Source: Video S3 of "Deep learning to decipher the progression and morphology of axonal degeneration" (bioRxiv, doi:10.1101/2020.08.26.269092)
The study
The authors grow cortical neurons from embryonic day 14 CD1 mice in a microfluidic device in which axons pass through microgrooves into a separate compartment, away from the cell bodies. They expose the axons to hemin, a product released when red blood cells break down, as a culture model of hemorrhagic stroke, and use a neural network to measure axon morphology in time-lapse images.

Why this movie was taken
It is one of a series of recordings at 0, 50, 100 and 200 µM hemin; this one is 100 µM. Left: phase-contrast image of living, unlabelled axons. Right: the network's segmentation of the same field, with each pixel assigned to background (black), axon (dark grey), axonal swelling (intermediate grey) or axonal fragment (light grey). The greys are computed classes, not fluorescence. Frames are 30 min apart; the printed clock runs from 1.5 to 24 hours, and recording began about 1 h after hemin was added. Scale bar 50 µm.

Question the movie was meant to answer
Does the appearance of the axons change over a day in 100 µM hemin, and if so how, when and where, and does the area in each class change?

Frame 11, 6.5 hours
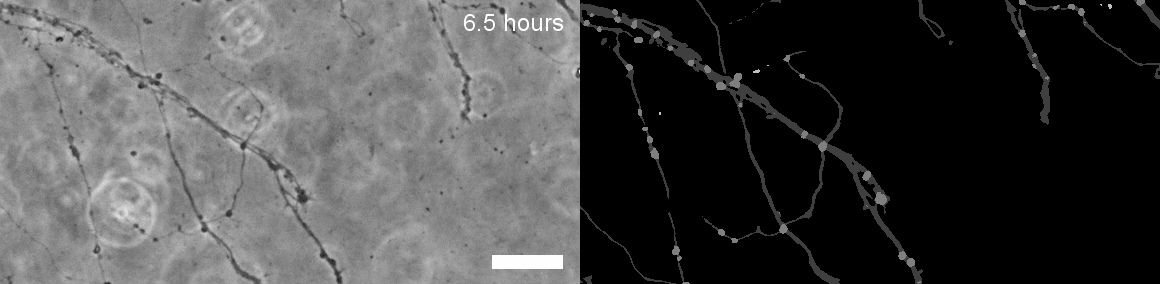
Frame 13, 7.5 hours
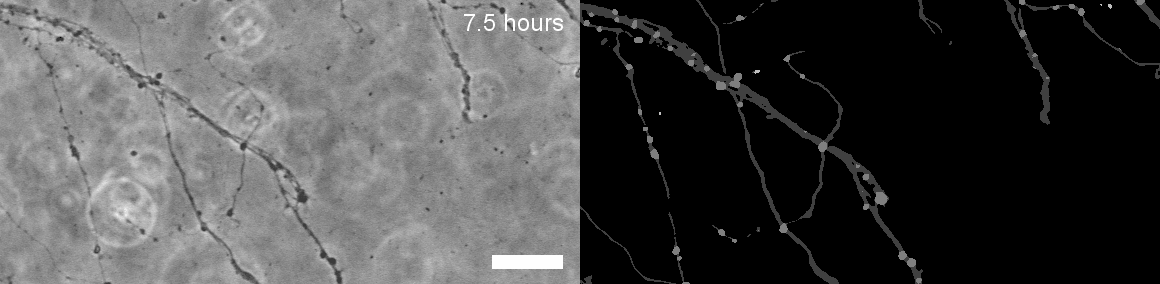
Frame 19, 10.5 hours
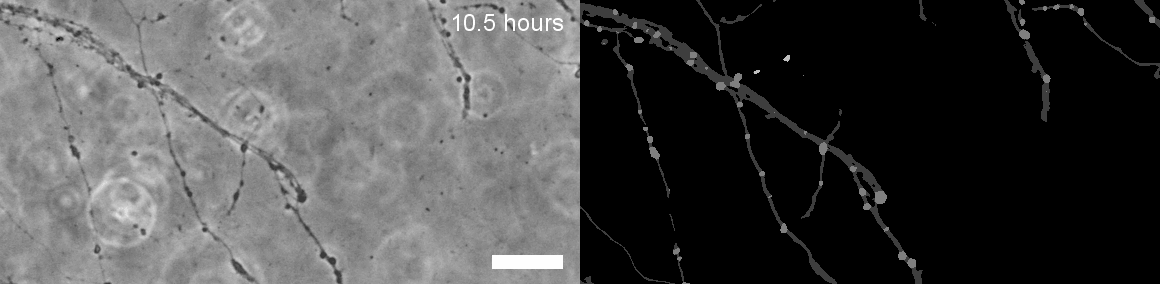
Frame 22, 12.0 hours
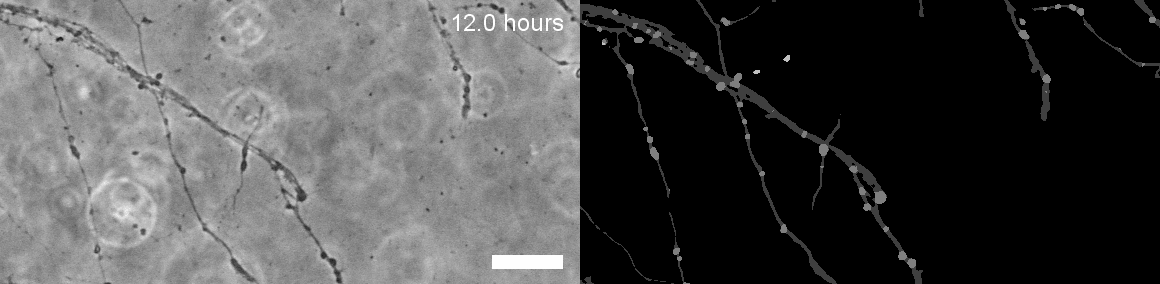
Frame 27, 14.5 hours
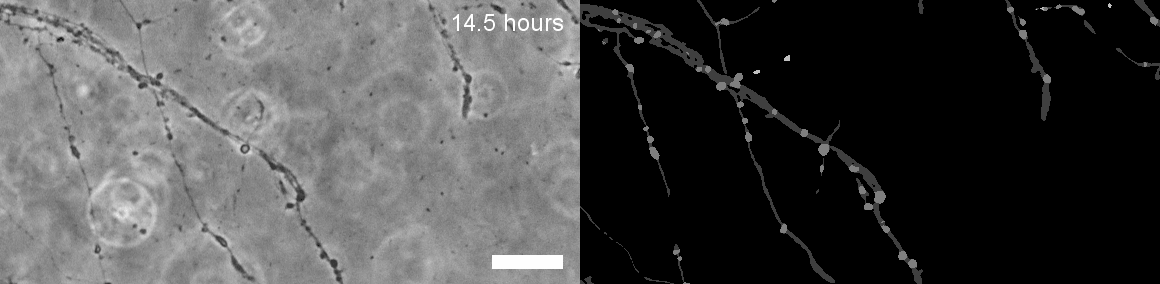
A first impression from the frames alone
Large swellings move slowly and then reverse direction in an axon with no visible break. Seen, with distances from the notes: a swelling moves about 50 µm toward the fascicle over 8 to 13 h, then a pale-centred body forms at the crossing and moves outward to merge with the distal swelling by 15 h. Established: motors can carry organelles in both directions, usually far faster on average than this. Inference: whole-calibre bulges drifting slowly and reversing fit cytoplasm pushed along a compliant tube by local contraction or osmotic imbalance, rather than a plug of stalled cargo. If so, many hemin swellings are travelling volumes and not markers of fixed injury sites.

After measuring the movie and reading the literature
Axon swellings travel and reverse under hemin
In one hemin-treated mouse axon, swellings moved tens of micrometres along a fibre with no visible break, and in one event material near the end bulb moved inward and came back, but the source paper already describes travelling swellings and its own example movie appears to show one backtracking.

What is missing comes first. Nothing here marks volume, cytoskeleton or motors, and frames are 30 min apart. The cause of the motion is untested, and conservation of volume could not be shown.

The movement itself is real, in one axon of one movie. Sampled frames are registered to 0.4 pixel, and a straightened-axon kymograph shows slanted tracks among many fixed ones. One dark swelling goes from 66 to 13 µm below the fascicle between 8 and 13 h, in stop-and-go steps. It meets another bead near 11.5 h and then stalls near 10-12 µm. It does not clearly reverse.

The reversal belongs to another body, in one event. From 12.5 h the swelling at the axon's end extends inward. By 13.5-14 h it is thinner, and dark, pale-centred bodies lie at the crossing. At 14.5 h one bolus is moving outward, and by 15.5 h it has rejoined the end swelling, whose mean darkness falls from 350 to 204 and recovers to 354. Two measurements go against simple shuttling. Total darkness is not conserved, and the inner stretch loses darkness as the body forms, so some material may come from that side.

The main rival is a second neurite tip creeping back and retracting. The untreated movie shows such a tip. I tested the neck beyond the bolus: it is no thicker than before the excursion but thicker than afterwards, so the test does not decide.

Moving bodies occur in 4 of 4 other movies opened, including the untreated one, where a small bead seems to turn back. I did not compare frequencies. The authors' plot has a transport class above zero without hemin and rising weakly with dose, though the classifier's precision for it is 0.442.

The paper has the core already. It names transport degeneration and draws it with double-headed arrows. In its example, Video S8, one swelling advances to 94 µm, is at 113 µm in the next frame, then advances to 77 µm. The published version keeps the category. I did not find in print the merging, or the draining and refilling of an end bulb. Older work on moving varicosities, recalled but not retrieved, may cover the general behaviour.

Verdict: a correct observation of something the paper reports in kind. That swellings can travel is supported for this axon; that many hemin swellings do, or that pressure drives them, is not.

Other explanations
(a) A second neurite tip creeping back from the end bulb and retracting, about 0.25. For: thick trailing shaft in f25-26; shaft thinner after the event than before (98-108 µm); in 0 µM a dark tip runs about 200 µm back along a thin axon over about 7-8 h. Against: isolated bolus at f27; fast return.
(b) Independent beads fading and forming in sequence, about 0.12. For: 30-min sampling; jump of about 19-30 µm between f24 and f25; beads already near the crossing in f23-24. Against: ordered positions afterwards.
(c) Motor-driven organelle clumps: not separable from the main explanation; slow stop-and-go averages of about 9-11 µm/h do not exclude motors.
(d) Growth-cone-like actin waves, about 0.08: PMC4805541 reports 2-3 µm/min, nearly all anterograde, shaft widened in and behind the wave; here the first leg is inward and no lamellipodia are seen.
(e) Drift excluded; focus could affect the pale centre.

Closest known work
Nearest opened: PMC8534012, the published source (passages): same recordings and category; it stresses that transport of constant-size swellings is halted. Left over here: the path of this axon's swellings, their merging, and 1 excursion at an end bulb. PMC4805541 (passages opened): actin waves widen young neurites and carry volume; differs in direction, stage and lamellipodia. PMC11581001 (passages opened): spheroids after axotomy shrink, break down or vanish; no travel along the axon in those passages. PMC7508847: search listing only. Recalled, not retrieved: 1980s work on motile varicosities in cultured axons, a lead and not a test.

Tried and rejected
Width and volume estimates were noisy and threshold-dependent; no conservation claim is made. Neck test at f27, run to separate a bolus from a second neurite: inconclusive (34, against 26-80 before and 10-27 after). Origin of the pale body only from the end bulb: weakened by loss of darkness on the inner side. Slow speed as evidence against motors: rejected. Absence of motion without hemin: rejected (and Fig. 8B).

